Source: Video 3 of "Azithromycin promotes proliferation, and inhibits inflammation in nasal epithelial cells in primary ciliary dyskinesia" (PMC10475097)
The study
Primary ciliary dyskinesia (PCD) is a genetic disorder of motile cilia. The authors took nasal brushings from healthy donors and from PCD patients with mutations in DNAH5, DNAH11 or CCDC39, grew the airway basal cells in culture, and measured inflammatory signals and cell growth with and without bacterial lipopolysaccharide and the antibiotic azithromycin.

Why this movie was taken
It is the representative recording for the DNAH11 donor (c.7904_7914+643del on both alleles, sampled at 6 months of age); the other three videos show wild-type, DNAH5 and CCDC39 cells. Cells were kept at an air-liquid interface for 21 days to form a multiciliated epithelium, then checked by phase-contrast and high-speed video microscopy before the treatments. The image is a single greyscale transmitted-light view with no fluorescent marker. The file has 29 frames of 640 by 480 pixels; frame rate, magnification and scale are not given.

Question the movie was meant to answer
Are cilia visible on these cultured cells, and what movement, if any, do they show?

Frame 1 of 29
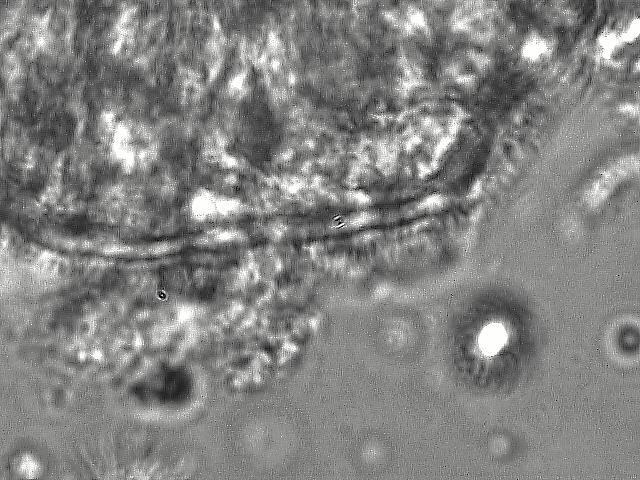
The tissue is a piece of airway epithelium regrown from a DNAH11 patient's basal cells, and it appears to have built cilia: fine, hair-like projections fringe its free border, clearest along the sloping shoulder of the sheet and less distinct beneath its long curved edge. The paired dark and bright lines along that edge probably mark the apical surface, sharpened by phase halos. The granular mass against it could be shed cells, mucus or out-of-focus epithelium, and the rounded bodies in the fluid are probably detached cells or debris.

In a healthy multiciliated cell, hundreds of cilia grow from apical basal bodies. Dynein arms use ATP to slide neighbouring microtubule doublets, and the axoneme converts that sliding into bending, so coordinated strokes carry mucus. DNAH11 is an outer-arm dynein heavy chain found in the proximal part of human respiratory cilia. The deletion here spans an exon-intron boundary, so it probably disrupts splicing and the motor. Cilia can still assemble without DNAH11, and in other patients' samples they often look structurally normal but beat stiffly, with reduced amplitude and sometimes abnormally fast; some are immotile.

The fringe therefore speaks to ciliogenesis, not function. One frame cannot show beating; the following frames must test whether the shafts bend, vibrate or stay still.

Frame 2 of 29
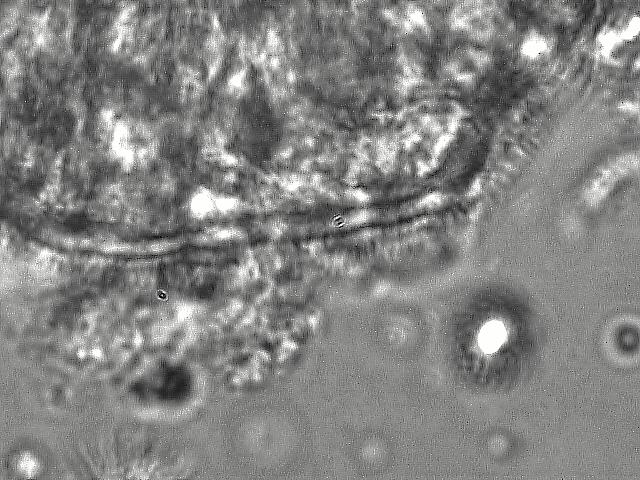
The shoulder cilia already move on their own between these two frames, though no tuft swings through a wide arc. The whole preparation steps by a very small distance, and once that is allowed for, the fringe changes about two and a half times as much as the cell interior beneath it: the outer parts of several shafts shift sideways and one curved shaft stands out, while the cell border keeps its shape. The palisade under the long curved edge also changes, more weakly. The nearby rounded bodies hold almost the same places, so there is no sign yet of directed fluid flow.

Movement confined to the ciliated border is what dynein-driven bending would give, and a small excursion suits the stiff, low-amplitude beating reported in some other DNAH11 patients (PMC7690114). One pair cannot exclude passive sway during the step, and the frame interval is unknown. Movement that continues while the tissue lies still would separate the two.

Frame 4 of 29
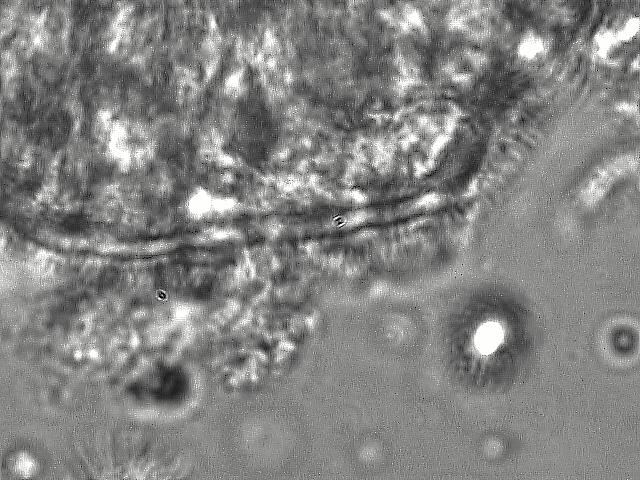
The cilia bend while the tissue rests, which is the test that matters here. From frame 2 to frame 3 the epithelium is almost still, yet the shoulder fringe changes about four times as much as the cell interior: the outer shafts shift and dark, slanting shafts come into view above an unchanged border. The palisade beneath the right part of the curved edge changes too. Stage movement or fluid jolts therefore do not explain it, and weak dynein-driven bending becomes the likelier cause.

Only afterwards, between frames 3 and 4, do epithelium, fringe and most loose bodies step together by a small distance while specks fixed in the optics stay put, as a stage or camera jolt would give. Cilia-driven flow would instead carry loose bodies past the tissue, and no such stream appears.

Near the lower border a fan of fine filaments, probably cilia on a separate cell, keeps its splayed pose. Ciliogenesis looks secure; bending at the shoulder is small and drives no visible transport.

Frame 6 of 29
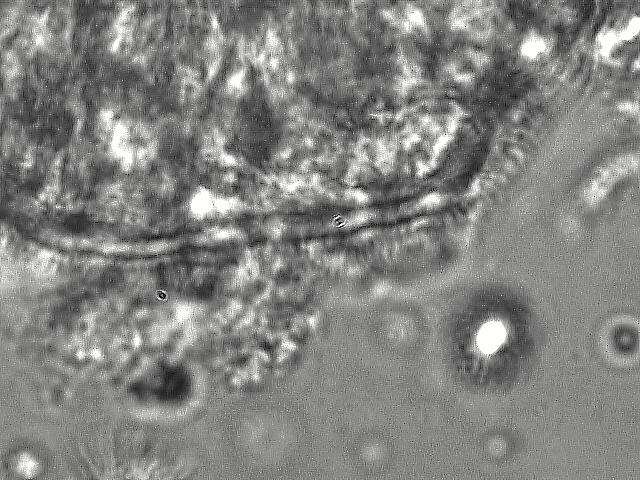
The shoulder cilia continue to make small bends of their own. Between frames 4 and 5 the tissue hardly moves, and the fringe still changes nearly three times as much as the cell interior; it goes on changing when the whole preparation then steps sideways. By the end one pale shaft stands out as a short hook, while the cell border beneath keeps its shape. The palisade under the curved edge changes as strongly, without a wide sweep, whereas the fan near the lower border alters no more than the cell bodies do.

Axonemes whose remaining dyneins still slide doublets, but bend only shallowly, would look like this, as reported for other DNAH11-deficient cilia. A jolt that passively bent the shafts fits poorly, because it should act on the fan as well and only during the step. Most loose bodies travel with the tissue, so the bending drives no clear transport.

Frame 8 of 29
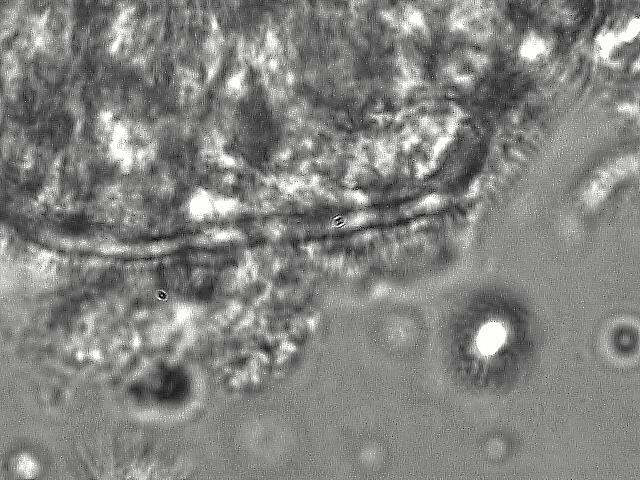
The shoulder cilia keep changing pose while the tissue is almost at rest. Their outer parts move in both frame intervals: the pale hooked shaft shifts and reshapes, and neighbouring dark shafts appear and fade, while the cell border, the nearby vacuole-like bright patches and the large loose body hold nearly the same places. The palisade under the right part of the curved edge also changes, about three times as much as the cell interior. The fan near the lower border keeps its pose.

This is hard to explain by a lasting passive displacement or a focus shift, which should leave the shafts fixed or alter the fan and cell texture too. Small bends from axonemes with weakened outer-arm force fit better. No shaft makes a wide power stroke. One small out-of-focus body shifts slightly more than its neighbours, which suggests drift rather than cilia-driven transport. The fan's cilia are either immotile or bend less than this image can show.

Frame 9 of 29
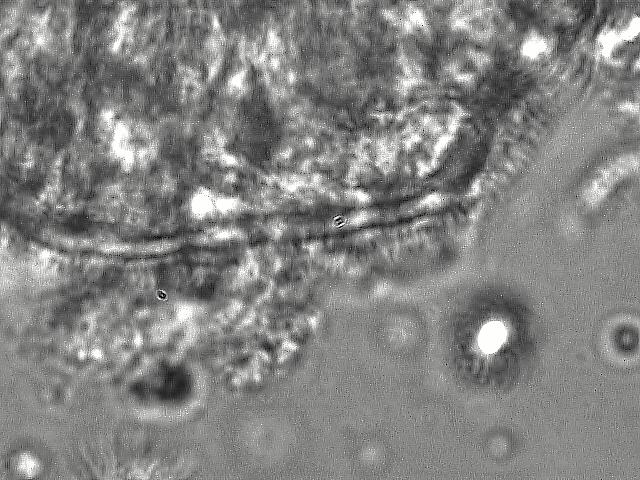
The shoulder cilia shift again: shafts that looked short and hooked a moment ago now look straighter and more evenly slanted, while the cell border beneath them keeps its shape. The fringe changes about three times as much as the cell interior, and the palisade under the curved edge about twice as much. Shallow bending would produce such a change of pose if the remaining dyneins, including inner-arm motors, still slide doublets in axonemes with weakened proximal outer-arm drive.

The whole preparation makes a small step at the same time, but cell texture stays as sharp as before, so a general focus change is a poor explanation. The fan near the lower border does not change with the shoulder, as passive sway might require.

The bending is small and not visibly propulsive: no loose body is carried past the tissue in a stream. The large loose body moves with the epithelium so closely that it is probably attached, so it says little about flow.

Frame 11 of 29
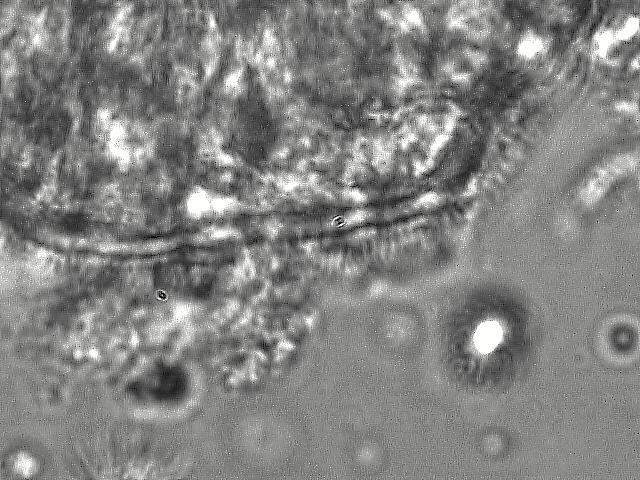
The shoulder cilia change most here while the preparation is nearly still, which strengthens the case for active bending. Between frames 9 and 10 the tissue barely moves, yet the fringe alters more than three times as much as the cell interior; when the epithelium and loose bodies then step sideways together, it alters no more than that. A passive tilt or focus shift tied to the step would give the opposite order.

Beneath the right part of the curved edge, the palisade also takes a new pose, nearly three times as different as the cell interior, and stands out as short, roughly parallel shafts pointing away from the apical border. That supports ciliogenesis without DNAH11, as other work would predict, and shows that these shafts bend too, though none sweeps widely.

The loose bodies largely keep their distances from the tissue, so the cilia drive no visible stream. Very restricted bending is now likelier than stasis for shoulder and palisade.

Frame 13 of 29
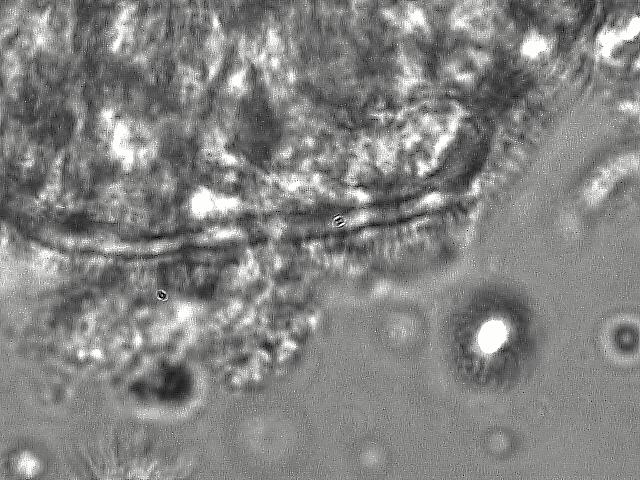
The cilia go on bending slightly without a resolvable power or recovery stroke. Between frames 11 and 12 the tissue is practically at rest, and both the shoulder fringe and the palisade still change more than twice as much as the cell interior. When the epithelium and most loose bodies then step sideways together, the shoulder changes by about the same amount and the palisade by more. The palisade's shafts move clearly away from their earlier pose, while the fan near the lower border changes no more than the cell bodies.

Axonemes with weak residual dynein sliding could bend this shallowly, and each patch seems to do so separately from its neighbours. The frames in the quiet pair differ throughout the fringe, so this is not a repeated exposure.

One small loose body shifts somewhat further than the tissue. Drift at a different depth explains that better than cilia-driven flow, because the other small bodies do not follow it.

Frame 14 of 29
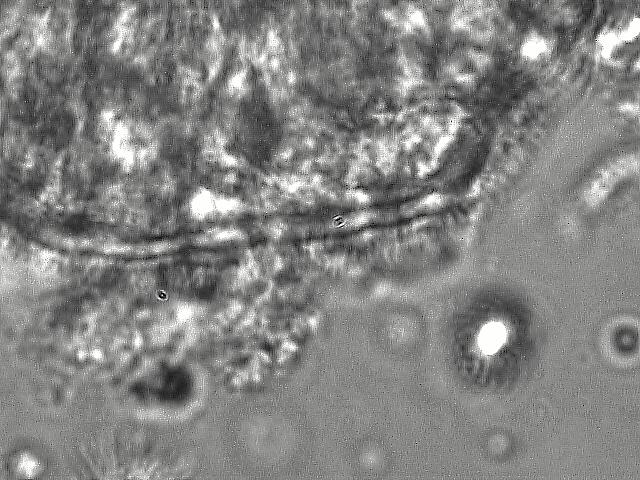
The palisade cilia change pose while the epithelium moves by only a very small distance, so a large shared step is not producing the effect. Beneath the right part of the curved edge the striations become coarser and less regular, and this band changes about three times as much as the cell interior, while the apical border and bright inclusions above it hold their places. The shoulder fringe changes almost as strongly. The fan near the lower border keeps its splayed pose and alters no more than the tissue.

Change limited to two ciliated borders, and absent from the fan and cell bodies, points to dynein-driven bending rather than grain. The excursions are still far short of a normal stroke, as expected if loss of DNAH11 leaves axonemes assembled but too weakly driven to bend far.

The small loose bodies largely keep their distances from the tissue, so the cilia move no visible stream of fluid.

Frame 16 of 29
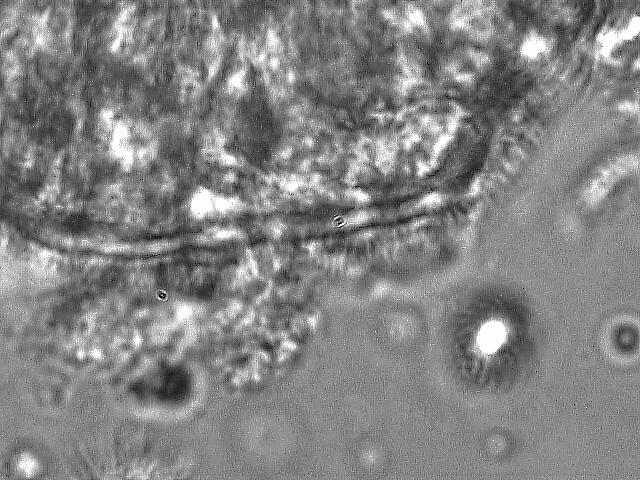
The shoulder cilia change pose again, and a shallow, restricted bend is the best explanation. They move through both frame intervals while the tissue shifts by only very small distances: the outer shafts look diffuse at first, then separate into coarser, more hooked strokes above an unchanged cell border. Their final pose resembles the one at frame 8, so the bend is reversible rather than a lasting displacement. The palisade under the curved edge changes as well, most strongly toward its middle, about three times as much as the cell interior. The fan near the lower border does not change detectably.

The contrast between these borders and the fan makes uniform blur or focus a poor explanation. Inner-arm and remaining outer-arm dyneins could probably produce such small bends without DNAH11.

Loose bodies still do not stream past the tissue, so no effective propulsion is visible.

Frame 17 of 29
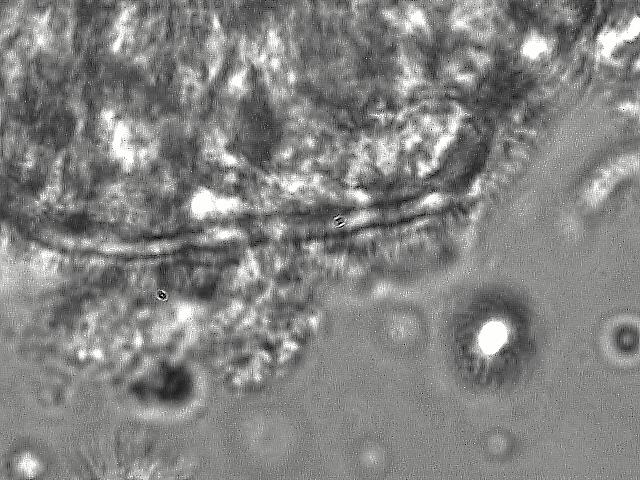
The cilia change pose again without completing a wide stroke. The tissue moves by only a very small distance, yet the shoulder fringe changes about three times as much as the cell interior: one upper shaft lies flatter and more curled over the border, and the pale hooked shafts below it soften. The palisade under the right part of the curved edge changes nearly as much. The fan near the lower border keeps the same splay.

Local changes of this kind could come from weak doublet sliding by the remaining dyneins, giving shallow bends that are not obviously coordinated between cells. The motionless fan argues against a general focus change or fluid sway, although a cell at another depth might respond differently.

The small loose bodies largely travel with the tissue rather than past it, so the twitching drives no visible flow.

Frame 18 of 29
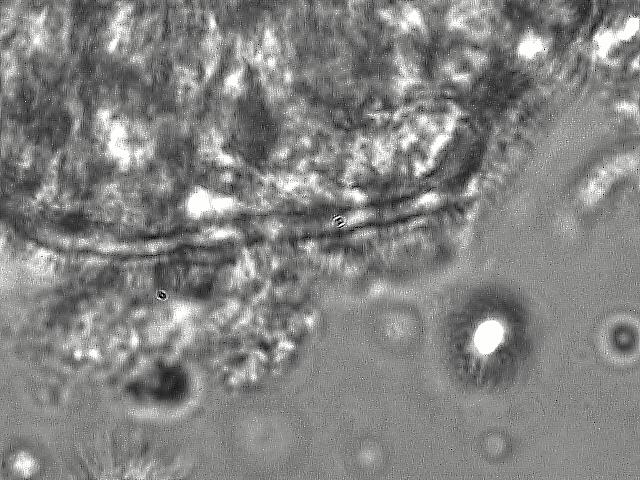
The cilia keep bending slightly even though the largest movement here belongs to the whole preparation. The epithelium and its bright inclusions step sideways, and the loose bodies go the same way, one of them slightly less far. That lag suggests a body at another depth or its own drift rather than cilia-driven transport.

With the step allowed for, the shoulder shafts lose contrast and look finer and less curled, while the cell interior stays just as sharp. Motion blur from the step should have softened both. The palisade under the curved edge changes about twice as much as the cell interior, and the fan near the lower border less than the cell interior does. Shallow bends by remaining dyneins therefore explain the shoulder and palisade better than blur.

Fine vertical hatching crosses the cell interiors, so individual palisade striations may be image texture, but texture fixed in the cells would not move independently of them.

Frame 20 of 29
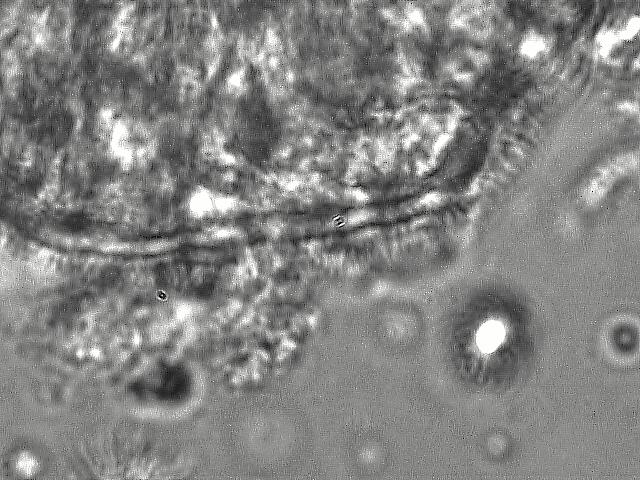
The shoulder cilia return to a coarser, more hooked pose without a wide sweep. They are already changing while the tissue is practically at rest, nearly three times as much as the cell interior, and continue as the epithelium and loose bodies take a small shared step. The cell border beneath keeps its shape.

The palisade under the right part of the curved edge now gives the clearest sign of reversible bending. Its poses at frames 4, 11 and 19 resemble one another, and the pose at frame 15 differs most from them, so the shafts swing away and come back over about seven to eight frames. Reversal of this kind suits weak beating by inner-arm and remaining outer-arm dyneins. The preparation jitters on a similar cycle, so the rhythm is less certain than the bending itself, which is just as visible when the tissue rests.

The loose bodies largely shift with the tissue, so no cilia-driven flow is visible.

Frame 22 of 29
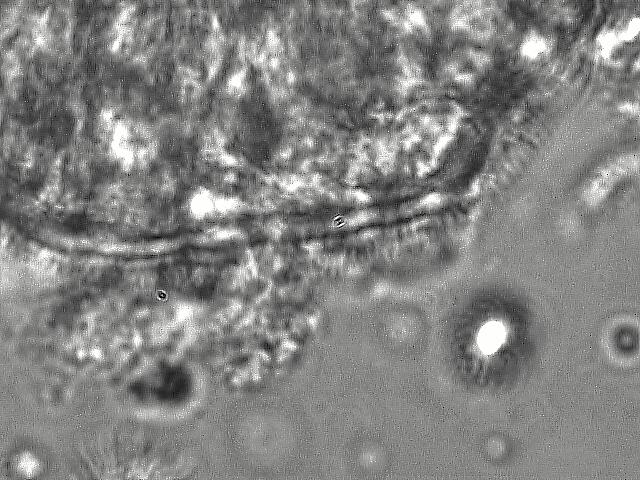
The shoulder cilia change pose through both frame intervals without a full stroke. The hooked pale shafts fade, and a dark, slanting shaft becomes distinct above them, while the cell border and bright inclusions behind keep their shape. The palisade under the right part of the curved edge shows the larger change, more than three times that of the cell interior, and passes to a different pose from the one at frame 19. The fan near the lower border changes little more than the tissue does.

These changes are as large over the first, nearly quiet pair as over the second, when the preparation steps a little further, so gross displacement does not produce them. Axonemes that remaining dyneins bend only shallowly, with DNAH11's proximal outer-arm force missing, would behave this way.

The small loose bodies shift slightly in their own directions rather than as a stream, so the twitching drives no visible flow.

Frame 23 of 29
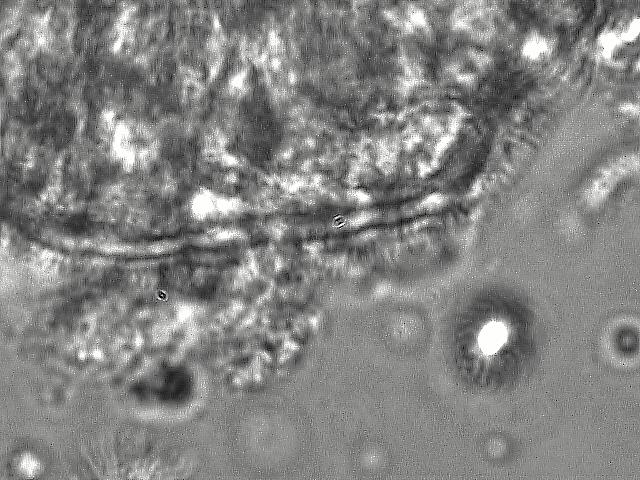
The shoulder cilia bend slightly again, and a shared change in sharpness does not account for it. Their outer shafts shift and look coarser, changing about two and a half times as much as the cell interior, while the apical border keeps its shape and the cell texture stays equally sharp. The palisade under the curved edge changes about twice as much as the cell interior.

The fan near the lower border gains a little contrast, so its filaments are easier to see, but they keep the same positions and splay. The texture around the large loose body does not sharpen with it. The fan is therefore best read as cilia holding still, or as filaments whose motion is too small to detect.

Weak bending by remaining dyneins in the shoulder and palisade stays the best explanation. The large loose body tracks the epithelium so closely that it is probably attached; none of the smaller bodies is carried along the border, so the cilia show no effective propulsion.

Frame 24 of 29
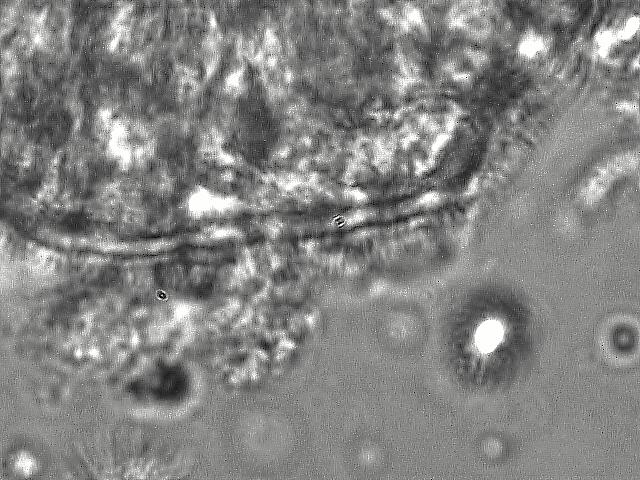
The shoulder and palisade cilia continue to bend by small amounts during the largest shared step in the recording so far. The epithelium and loose bodies move the same way by nearly the same distance, while specks in the optics stay fixed. With that allowed for, the shoulder and palisade still change more than twice as much as the cell interior: the hooked look gives way to a distinct, dark, slanting shaft, with the cell border unchanged.

The fan near the lower border loses a little contrast without altering its splay. Neither the cell texture nor the radial texture around the large loose body softens with it, so general motion blur or defocus is not the cause of the ciliary changes. Shallow bending by remaining dyneins remains the better explanation.

No loose body is carried along the border, so the bending gives no visible propulsion.

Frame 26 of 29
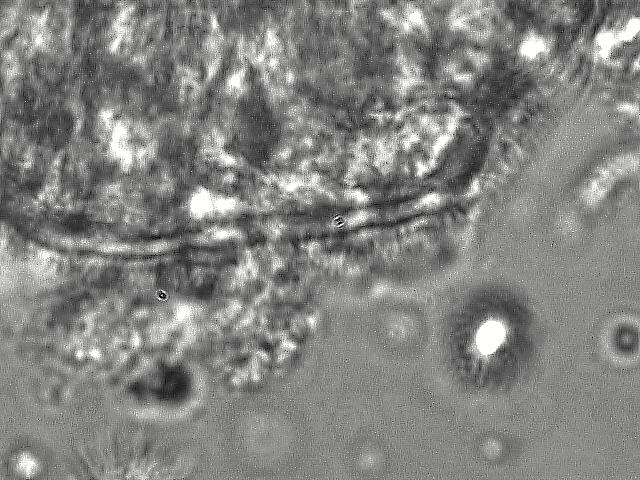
The cilia are still bending while the tissue rests. Between frames 24 and 25 the epithelium scarcely moves, yet the shoulder fringe changes about three times as much as the cell interior, and the palisade more than twice as much. They continue at the same level when epithelium and loose bodies then take a small shared step. By the end a long, pale, slanting shaft stands out at the shoulder, and the dark shaft seen at frame 24 has faded.

Cell texture and the radial texture around the large loose body keep almost the same sharpness, so recovered focus does not explain this. The fan near the lower border keeps the same splay throughout, as expected of cilia that are immotile or bend too little to see.

Inner-arm and remaining outer-arm dyneins could produce these shallow bends. One small body drifts a little, but no stream carries loose bodies past the tissue, so the cilia show no propulsion.

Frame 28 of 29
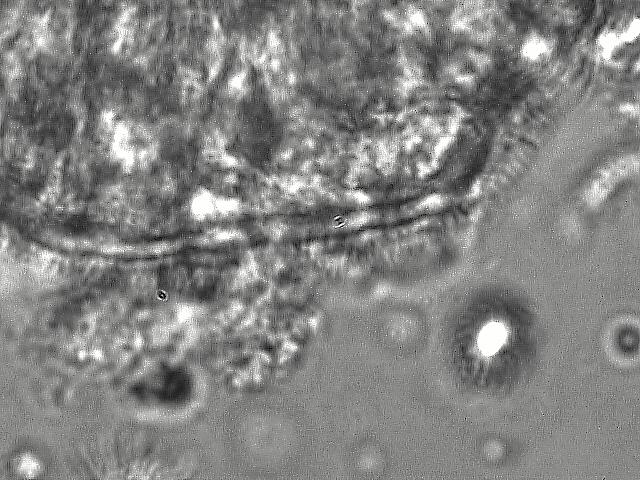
The cilia near the end of the recording are assembled and still bending slightly. The shoulder fringe changes in both frame intervals, about two and a half to three times as much as the cell interior, and settles with dark, distinct shafts in a pose resembling frame 24. The palisade under the right part of the curved edge also keeps changing. The preparation's own steps are small, and the cell border holds its shape. The fan near the lower border shows no change beyond that of the tissue.

Ciliogenesis without DNAH11 is secure, and small active bends at the shoulder and palisade are the best reading, because they recur whether or not the tissue moves. The remaining dyneins probably lack enough proximal outer-arm force for a full stroke. The fan's cilia may be immotile, so motility could differ between cells.

Loose bodies never stream past the tissue, so I see no effective propulsion, although the unknown frame interval limits that conclusion.

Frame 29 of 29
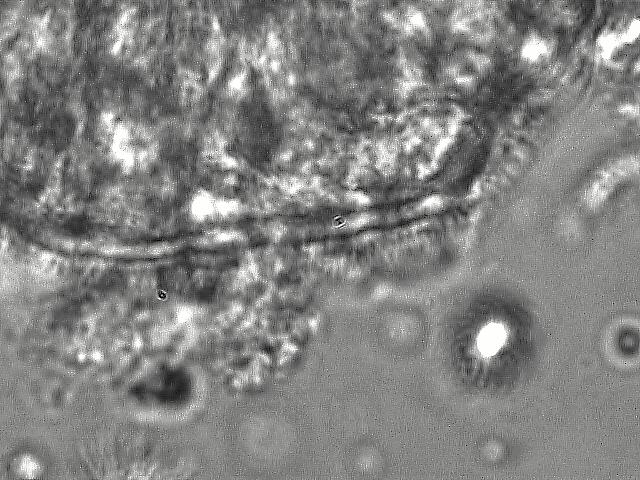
The cilia end the recording still in motion, and this last interval is a fairly clean test because the epithelium moves by only a very small distance. The shoulder shafts, separate and dark a moment ago, give way to a pale hooked shaft, and the fringe changes about four times as much as the cell interior. The palisade under the curved edge changes about three times as much, while the bright inclusions and apical border hold their shape. The fan near the lower border keeps its splay.

Shallow bending by remaining dyneins is the best explanation, since blur or focus would also alter the cell texture. Even so, no shaft sweeps through a wide stroke, and loose bodies scarcely move, so the cilia drive no consistent flow.

The movie thus supports ciliogenesis in DNAH11-mutant cells with weak, restricted and apparently non-propulsive motility at the shoulder and palisade. Whether this is fast or slow twitching stays open without a known frame rate.

